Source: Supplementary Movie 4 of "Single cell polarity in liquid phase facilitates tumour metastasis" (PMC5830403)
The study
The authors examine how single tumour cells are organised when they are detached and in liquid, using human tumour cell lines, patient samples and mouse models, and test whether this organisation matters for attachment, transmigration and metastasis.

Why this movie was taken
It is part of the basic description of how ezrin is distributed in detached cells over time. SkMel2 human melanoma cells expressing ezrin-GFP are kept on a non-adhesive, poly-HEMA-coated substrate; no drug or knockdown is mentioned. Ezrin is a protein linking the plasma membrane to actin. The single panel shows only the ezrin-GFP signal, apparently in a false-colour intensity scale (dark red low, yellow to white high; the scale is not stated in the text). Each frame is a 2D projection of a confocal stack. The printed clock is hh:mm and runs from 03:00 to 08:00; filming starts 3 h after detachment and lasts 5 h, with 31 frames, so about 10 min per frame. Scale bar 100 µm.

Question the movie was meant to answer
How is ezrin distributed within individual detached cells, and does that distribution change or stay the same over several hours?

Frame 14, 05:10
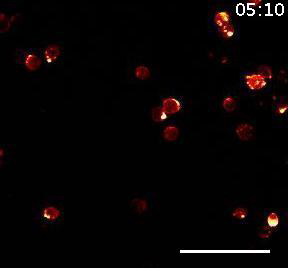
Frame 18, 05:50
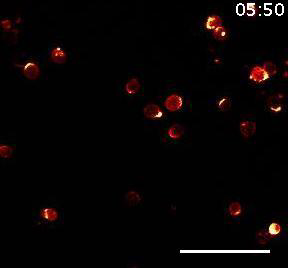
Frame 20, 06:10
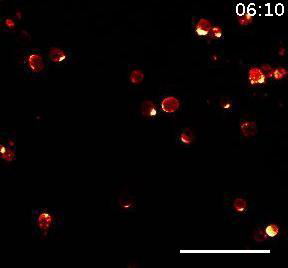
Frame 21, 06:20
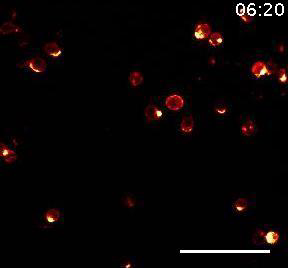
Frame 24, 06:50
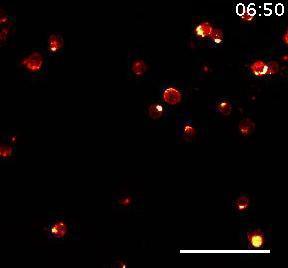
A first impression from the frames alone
A cell seems to stop turning once its scattered ezrin spots have become one cap. Seen: up to 05:00 the cell carries several spots whose arrangement changes between frames, and it is stretched from about 03:40 to 04:10. From 05:30 its single cap stays on the same lower side for 2.5 h, while nearby loose cells swing their caps. Known: free spheres in liquid should tumble, and folded, ERM-rich membrane can be adhesive. Inference: coalescence and the end of turning coincide, so the new pole, or the opposite cortex, may hold the cell weakly to the dish, debris or an unlabelled neighbour. Alternatively, a quieter cell simply makes clustering easier to see. The notes record the constant side but not this coupling.

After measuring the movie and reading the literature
Ezrin cap holds direction; link to turning unproven
One floating melanoma cell gathers its ezrin spots into a single cap that faces the same way for 160 minutes, but the cell was already holding its direction while stretched an hour earlier and other capped cells keep turning, so the movie does not show that the cap stops the turning.

Two things cannot be settled here. Ezrin-GFP is the only marker, so turning and spot migration cannot be separated while the cell carries several spots. And this is one cell, with four others for comparison.

Detached SkMel2 cells gather ezrin, actin and folded membrane at one pole. In the small lower-right cell, two to four spots become one lower cap at 05:10-05:20, and the cap keeps its side in 17 of 17 frames, 160 minutes, with an rms change of 18° per 10 minutes. A free sphere of this size in water-like medium should wander 39-46° about each axis per frame; none of 4000 simulated caps was as steady, and a neighbouring capped cell wanders at about the predicted rate. So the steady cap is real and some restraint is likely. The restraint is inferred; its cause is untested.

That turning stopped when the cap formed is not supported. An hour earlier, while stretched, the cell held its long axis within 109-128° in 8 of 8 frames, which Brownian turning almost never gives at up to three times water viscosity. The only four early frame pairs with a clear registration show no rotation. Between 04:30 and 05:10 registration is uninformative. A short release followed by a new hold is therefore possible.

Several measurements lean the other way. Large fitted rotations occur in 3 of 13 early pairs and 0 of 16 late pairs (mean difference p=0.10); a rank test sees no difference but has power of only 0.55-0.71. Small displacements fall after the cap, but p is 0.076 once the choice of split is corrected, and a turning cell shows a nominally stronger drop.

Other cells give no rule. Of three cells that form a single cap, two then hold it and one goes on turning; two more cells with bright caps turn. The index cell also jumps 8-9 pixels twice with its cap on the same side, which argues against a short anchor to the dish.

None of the five other movies can test this. Movie 7 offers a lead: a stretched cell with an ezrin spot at each end rounds to one dominant pole while thin fibres keep its orientation. No fibre is visible in the index cell.

The source paper reports that poles persist in this movie, that spots fuse into one pole and that poles attach unspecifically. Figs 1, 2, 5 and Supplementary Fig. 1 do not plot turning. Patchy adhesion slowing rotation is known for rolling leukaemia cells. What remains beyond print is a timing coincidence in one cell, not established.

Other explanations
(a) The pole, or the opposite cortex, captures the cell when it forms (first reader). For: 2 of 3 cells that form a cap then hold it; 3/13 against 0/16 large registered rotations; fewer small translations; the paper argues that poles attach unspecifically. Against: already held in 8/8 frames an hour earlier; 3 of 5 capped cells turn (R 0.13, 0.24, 0.32); 8-9 px jumps with the side kept argue against a short anchor to the dish. About 20%.
(b) Readout effect alone: scattered dim spots look like turning, one cap looks steady. For: early registration has almost no discriminating power outside f6-10. Against: late steadiness exceeds the Brownian model. It is part of the best explanation; as the whole account about 12%.
(c) Viscous medium or chance. P(R>=0.95)=0.005 at three times water viscosity, and neighbours turn fast. About 6%.
(d) The cell turns while the pole stays put in the laboratory frame by moving through the cortex. Not excluded, since ezrin is the only marker; nothing asks for it. About 7%.

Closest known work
PMC5830403 (source, opened): nearest. Same: spots fuse to one pole, poles persist for hours in this movie, poles favour attachment. Left as new: only the timing of steady orientation relative to cap formation in one floating cell, which is not established. PMC6744547 (review, opened in passages): unspecific attachment through the pole; no rotation data in those passages. PMC5349612 (opened in passages): rotation tracking of HL-60 cells rolling under flow, patchy adhesion slows rotation; no ezrin cap, no static suspension. PMC5762343, PMC4891134 (abstracts only): non-adherent tumour cells drift and are tethered artificially for imaging.

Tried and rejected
Dipole angle as a turning measure before the cap (asymmetry near 0.1, too noisy). Registration as proof of equal rotation before and after: withdrawn, because power is 0.55-0.71 and margins are low. Translation drop as evidence: weakened to p=0.076 after split correction; track 8, a turning cell, shows a nominally stronger drop (p=0.017), so the drop is not specific. Stage drift and brightness change. A common field orienting poles: index points down, track 9 right, track 11 sweeps round. Synthetic rotation control recovered 12/12 angles but is too easy; the fast-turning cells are the real positive control. Population test: too few cells. In my first draft the opened movies were mislabelled; they are Movies 16, 9, 15 and 13, now with 7.

